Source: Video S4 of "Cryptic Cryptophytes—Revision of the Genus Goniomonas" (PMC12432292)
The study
The authors isolated colourless, bacteria-eating cryptomonad flagellates (goniomonads) from freshwater, brackish and marine sites, grew them as single-strain cultures with bacteria as food, and compared their form by light and electron microscopy and their 18S rDNA sequences.

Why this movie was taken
It is probably part of the light-microscopic description of living cells. One unlabelled, untreated cell is seen; there are no fluorescent markers, and grey levels are optical contrast only. Cultures were filmed in Petri dishes with coverslips on an inverted microscope (100× oil objective, differential interference contrast); earlier recordings used video-enhanced contrast. Which camera system was used here is not stated. Previously described goniomonads are laterally flattened, with a truncated front end, two flagella arising near it, a transverse band of ejectosomes (extrusive bodies) close to the front margin, and a contractile vacuole near that band. Single panel; no clock, scale bar or frame interval is given.

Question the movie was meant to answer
What do the shape, internal structures and flagella of the living cell look like, and what do they do over time?

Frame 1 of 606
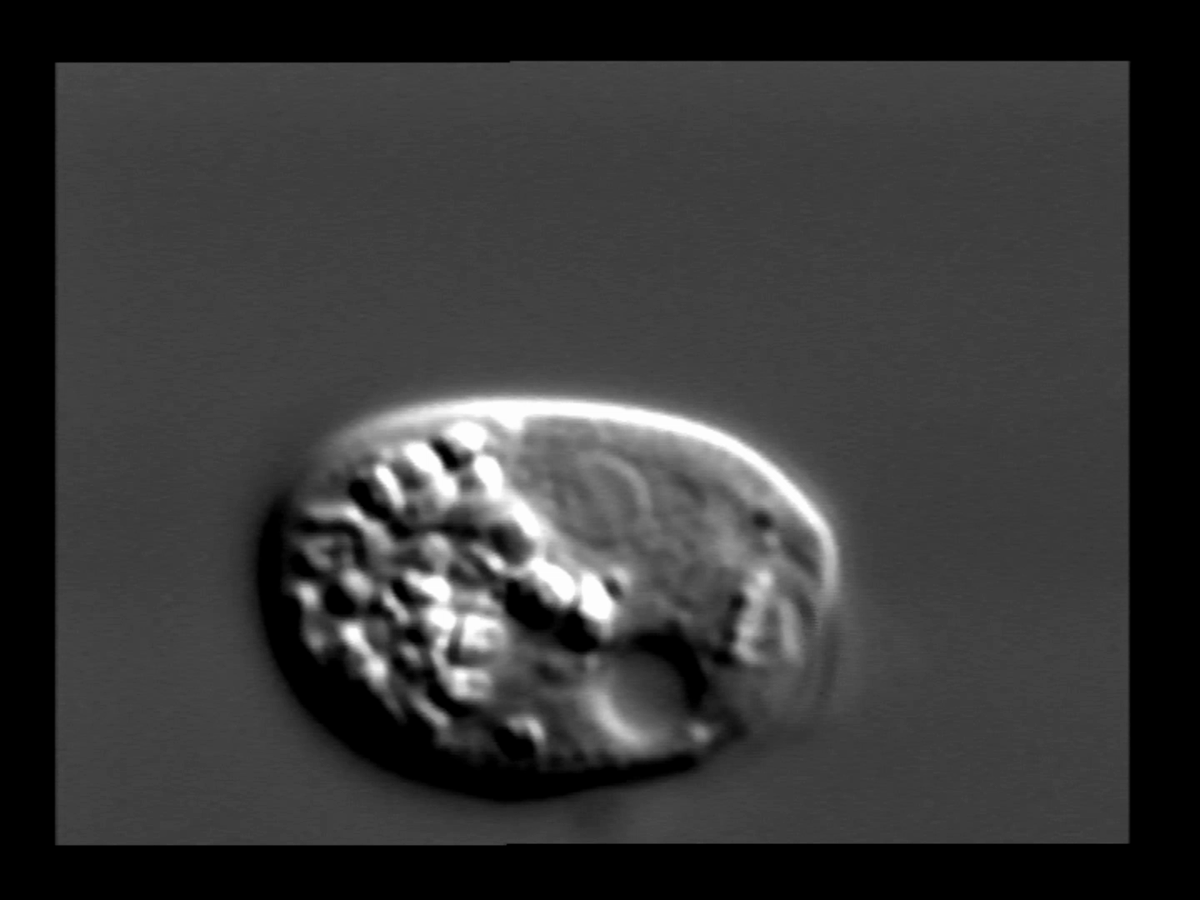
This single goniomonad is a colourless, bacteria-eating cryptomonad, a flattened cell that normally uses two flagella at its front end to move and handle prey. It digests bacteria in food vacuoles, and ejectosomes can discharge explosively when it is disturbed. In freshwater protists, water enters by osmosis, and a contractile vacuole collects and expels it in repeated cycles. The recording can show whether this cell does so, and how its flagella and inclusions behave.

The cell is intact, with a smooth, firm outline that suggests a supportive periplast. A short row of grains lies just behind one end, probably the ejectosome band, which marks that end as the front. Close to it, against one margin, sits a large round vacuole whose relief shading is opposite to that of the granules, as expected for watery contents less refractile than cytoplasm. Its position and size fit a contractile vacuole well into filling, though one frame cannot prove that. Strongly refractile bodies crowd the rear half, probably food vacuoles and storage granules, so the cell appears well fed. The faint ring in the clearer cytoplasm ahead of them is possibly the nucleus or its nucleolus. A faint blur beyond the front may be a beating flagellum, but neither flagellum is resolved.

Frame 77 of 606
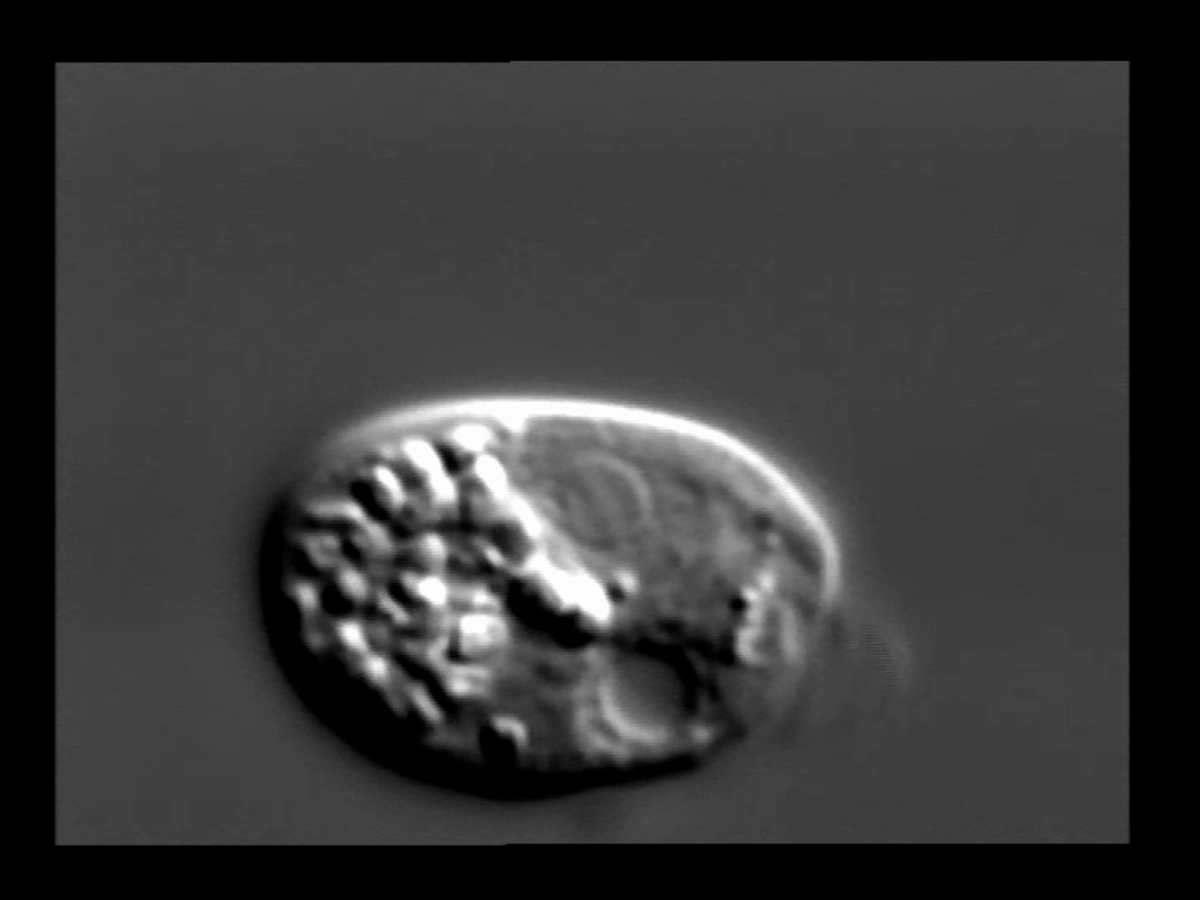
The goniomonad keeps beating at its front end without swimming away, so it is probably held against the glass or lightly compressed. At least one flagellum can now be made out, which supports the earlier suspicion: a thin, curved filament projects from the front and takes a different position each time it is seen. More than one faint streak is present, but fast beating blurs them, so I can't confirm two flagella. In other goniomonads such beating moves the cell and can bring bacteria to it; no capture is visible here.

The large vacuole has not emptied. It looks slightly smaller, if anything, and a lumpy fringe has gradually appeared along its rear side. These may be small vesicles gathering water, as feed or replace contractile vacuoles in other protists, but a slight focus change could also reveal them. The refractile bodies bordering the clear cytoplasm have shifted slightly and now overlap, while the outline, the possible nuclear ring and the probable ejectosome band persist, with no sign of discharge.

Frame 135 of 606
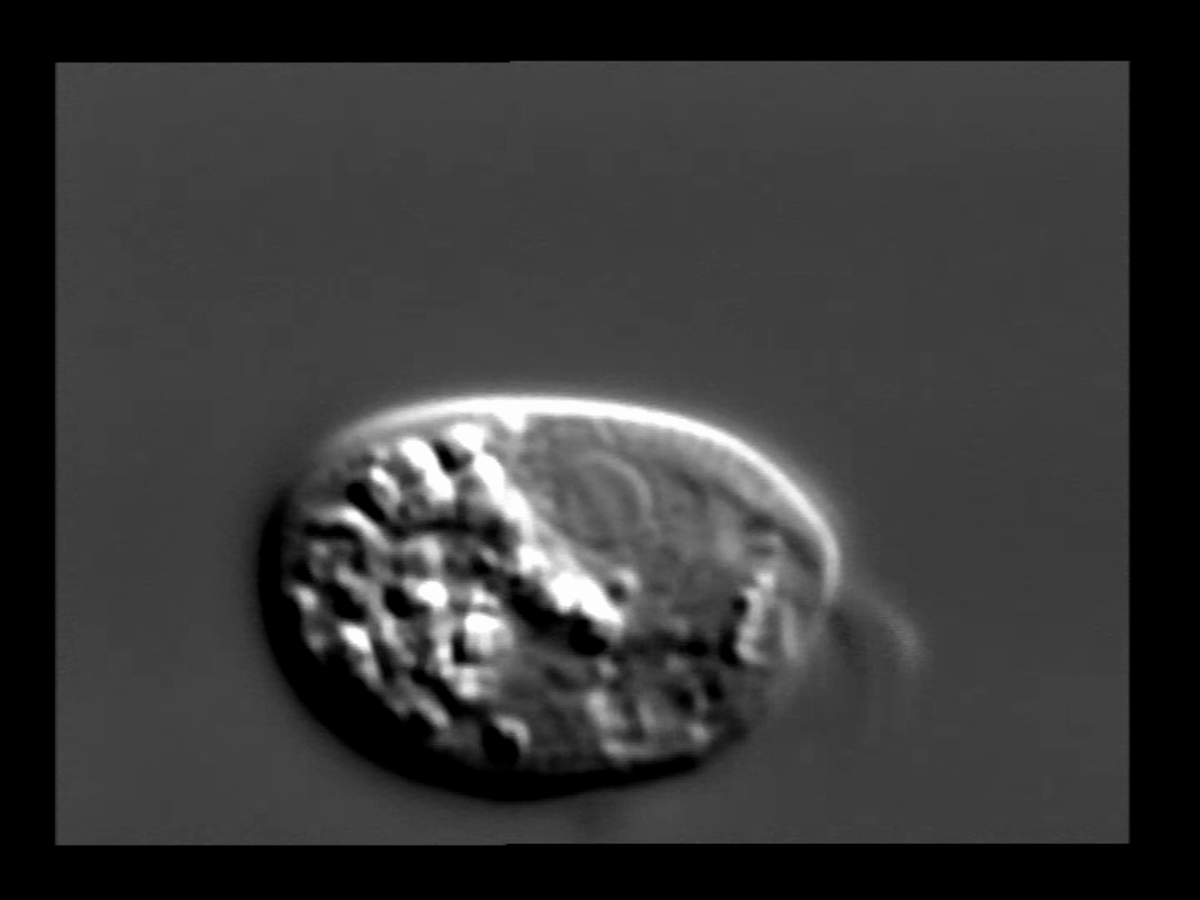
The goniomonad has now expelled its water: the large vacuole shrinks step by step and is gone as a single round space, which strongly supports its identity as a contractile vacuole. The nuclear ring and ejectosome band keep their sharpness while it shrinks, so a focus change is an unlikely explanation. Water probably leaves through a pore in the nearby membrane, but no pore is seen. The vacuole closes progressively rather than in one snap, perhaps squeezed by cytoplasmic pressure; the slight shrinkage noted earlier may have been the start.

The lumpy fringe outlasts the collapse, and several small, rounded compartments now occupy the site. They are probably collecting vesicles that will fuse into the next vacuole, though folded remnants of the old membrane are possible. Neighbouring refractile bodies have edged toward the vacated space, while the cell outline holds. The flagellar beat continues, sweeping from ahead of the cell to close along its front margin.

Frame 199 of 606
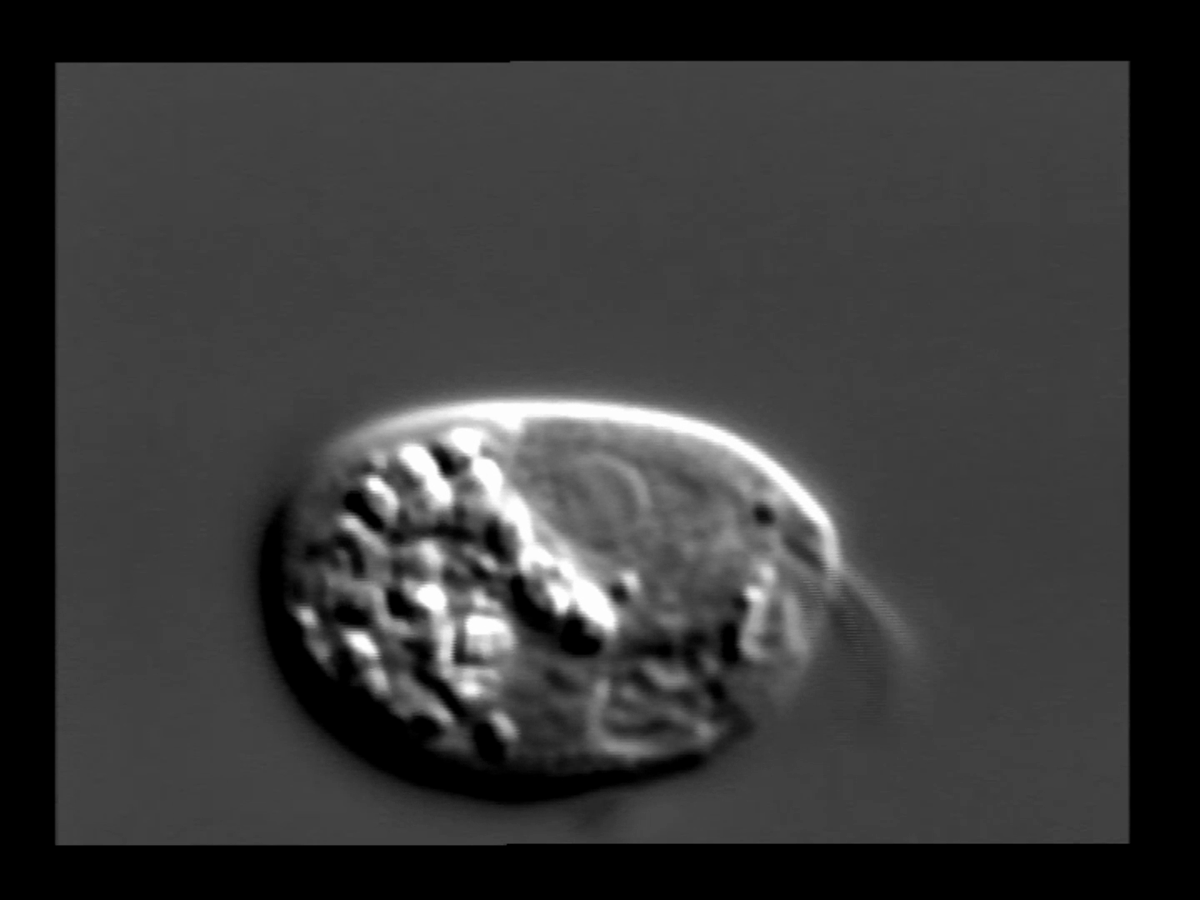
The goniomonad is starting to rebuild its contractile vacuole at the site that just emptied. The small, rounded compartments there rearrange little by little over most of the interval: they hold their form briefly, then become elongated, and in the later part they lie as fewer, larger compartments enclosed at the rear by a smooth, continuous curved edge. Such steady, local remodelling favours collecting vesicles merging as they take up water over the alternative of folded membrane left from the old vacuole, although individual fusions are not resolved. In other protists, contractile vacuole membranes carry proton pumps (PMC3060929) that probably drive ion and water uptake, and the same could apply here. The large round vacuole has not yet re-formed.

The nuclear ring and ejectosome band stay almost unchanged and the refractile bodies behind the site largely stay put, so the remodelling is local. A small dark body near the front corner on the convex side has become sharper, possibly through a slight focus change. Flagellar beating continues from beside that corner, where the insertion probably lies; the flagellar number remains unresolved.

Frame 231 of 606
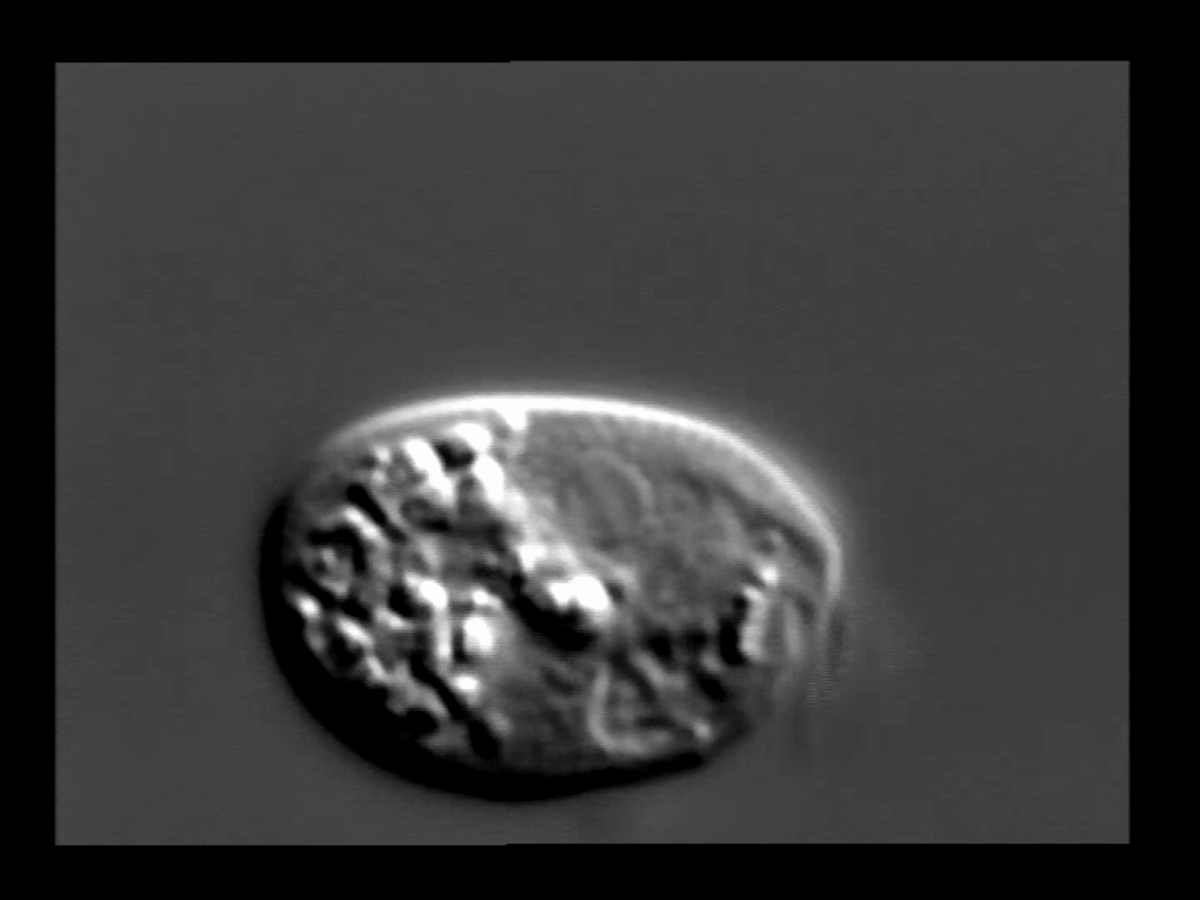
The goniomonad's water-collecting system is still in its early filling phase: the curved rear edge persists and no large round vacuole has formed, but the compartments inside it go on changing slowly, as a narrow oblique gap opens between the rear group and the one nearer the front. The nuclear ring is steady meanwhile, so this is probably real remodelling. Filling is evidently slow compared with the emptying seen earlier.

The abrupt change at the end is probably a shift of focus, or a slight roll of the cell, rather than movement of the contents. The refractile bodies change shape together across the rear half, the nuclear ring fades and the dark body near the front corner almost disappears, while the outline holds. The curved edge persists through this change, which supports a real compartment boundary. A ring-shaped inclusion now clearer near the rear margin may be a food vacuole.

Flagellar beating continues, with streaks sometimes diverging from the front corner, as two flagella would produce, but one beating filament could blur similarly.

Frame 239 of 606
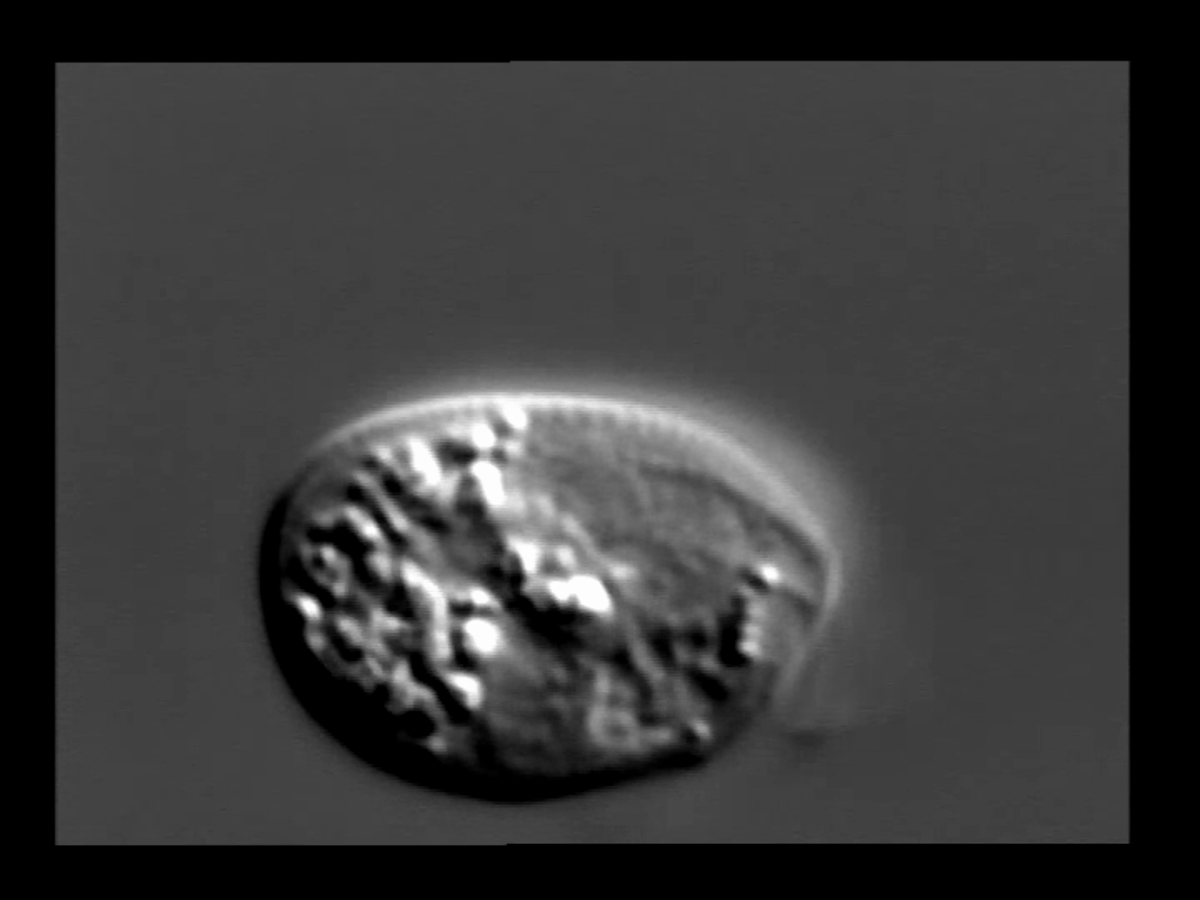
The goniomonad's surface architecture is coming into view as the focal plane continues to move through the cell. The nuclear ring fades out while the refractile bodies change shape together and the outline holds, which supports the focus shift proposed earlier over real movement of the contents.

The long convex margin now carries a row of fine, evenly spaced beads, so the outline called smooth at first is in fact regularly textured. In other goniomonads, the periplast consists of plates beneath and on the membrane, with small ejectosomes along plate borders; either could produce this spacing, but light microscopy alone cannot separate them. A thin line curving toward the front, inside this margin, is possibly a surface ridge or plate edge. The main ejectosome band now resolves into several separate grains, still undischarged.

At the vacuole site, the curved edge looks lumpier and no round vacuole has formed; these differences are probably focal. The flagellar blur continues beyond the front corner.

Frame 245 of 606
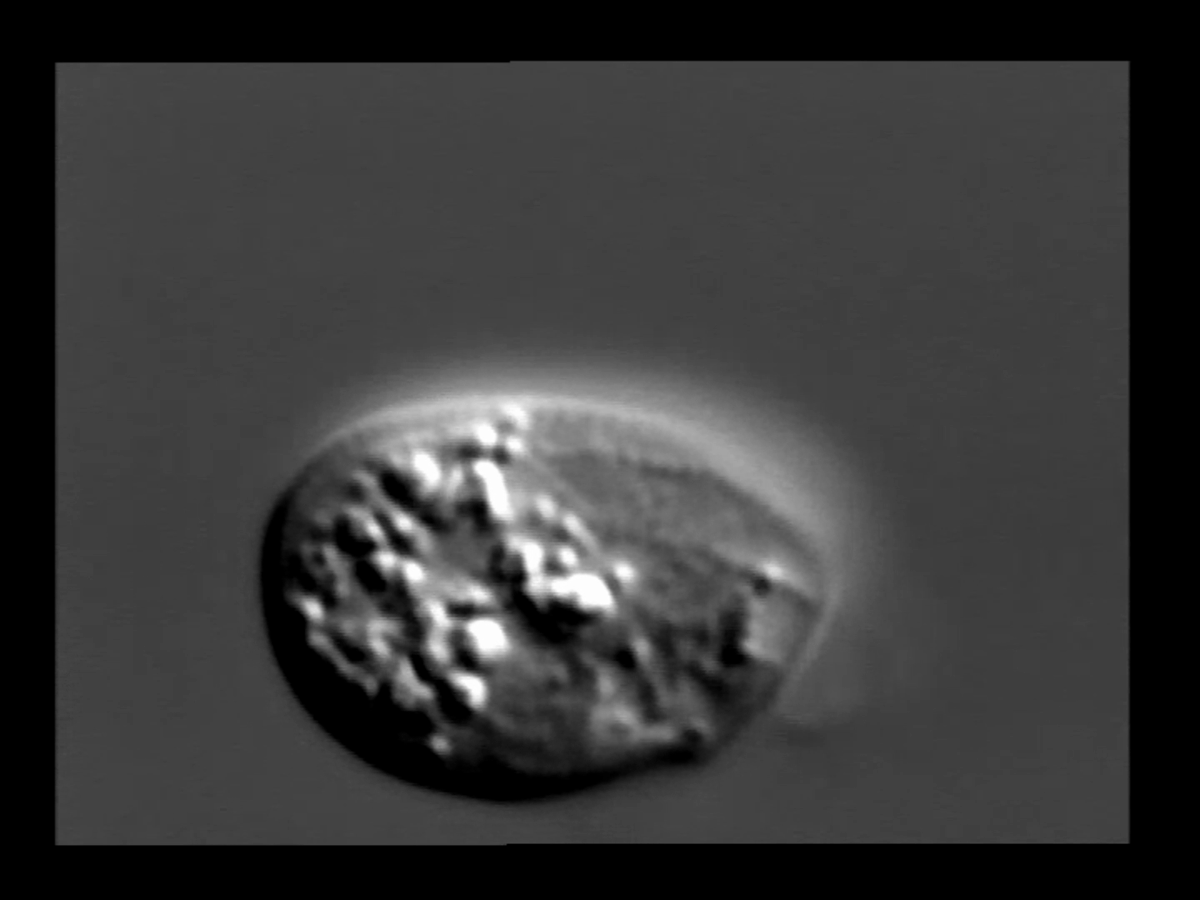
The goniomonad's near or far face is probably now in focus, revealing more of the surface relief that may stiffen this flattened cell. The marginal beads fade while the line inside that margin becomes longer and finely jagged. Another line stands out from mid-cell to the front, and a thin oblique line runs from the refractile bodies toward the vacuole site. Other goniomonads have longitudinal ridges or folds along periplast plate borders, so some of these lines could be such features, though internal fibres remain possible for the oblique one.

This oblique line runs between the curved edge at the vacuole site and the front, where a gap opened between the compartments before. The line and the curved edge are visible together and lie apart, so they are different structures, and the line could itself be the border of a compartment. The small ring at the site blurs, and no round vacuole is visible. The ejectosome grains blend into a paler patch without visible discharge, and the refractile bodies look rounder but keep their places; both changes fit a focus shift. The flagellar streak still changes position ahead of the cell.

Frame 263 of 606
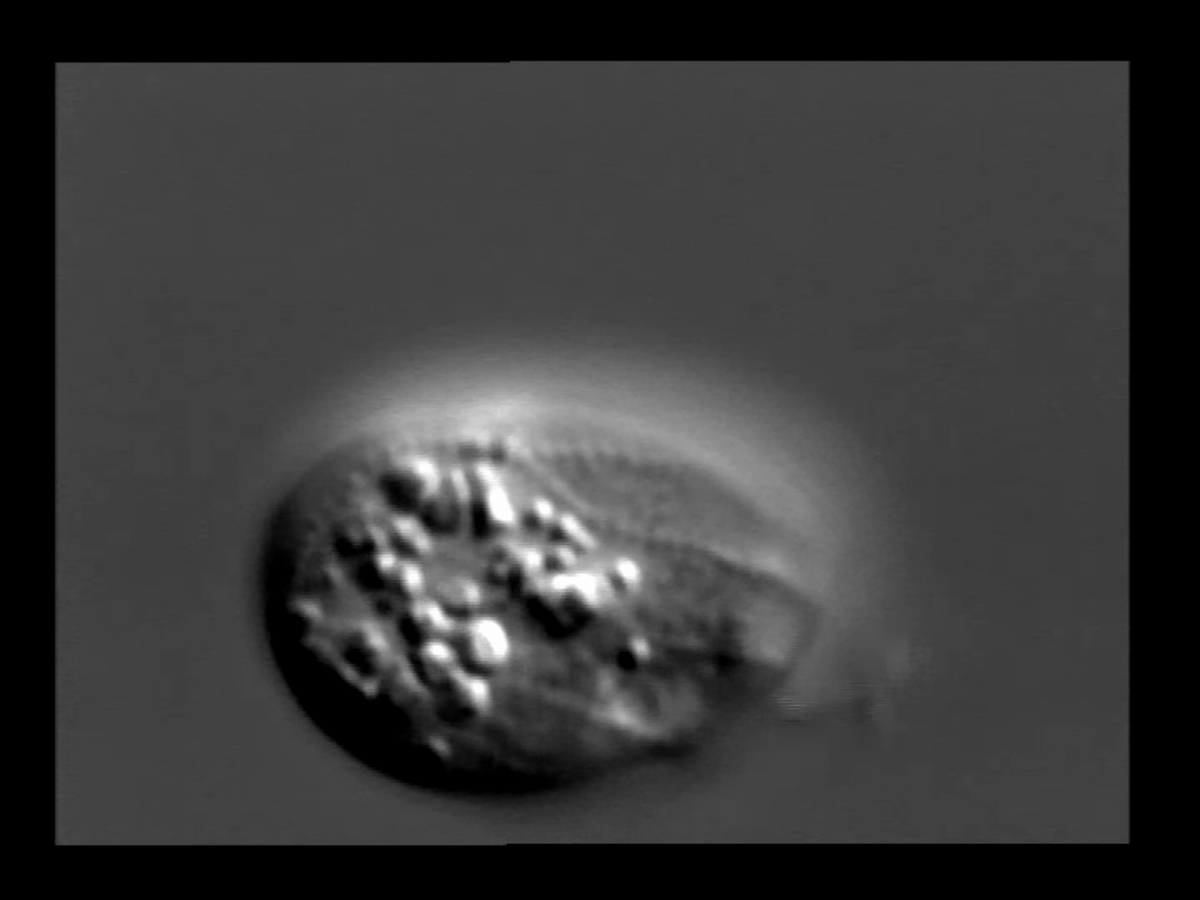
The goniomonad's surface now appears to be organised in finely beaded longitudinal lines. As the outer margin blurs, the two lines running toward the front become more regularly dotted, which supports their lying on one flattened face. Ridges or periplast plate borders studded with small ejectosomes would explain this pattern, and ridges would probably help stiffen the flattened cell, but the dots' identity remains uncertain.

The oblique line beside the vacuole site fades while the surface lines sharpen, so it probably lies deeper, favouring an internal fibre or compartment edge over the surface ridge I considered. A small refractile grain remains near its former course. No round vacuole is visible, but this plane may miss one, so refilling cannot be judged.

Large refractile bodies separate into smaller grains without clear displacement, as expected from focusing. Ahead of the front corner, a bright spot and short streaks appear and shift; they could be flagellar bends entering focus or a particle in the current, and no capture is seen.

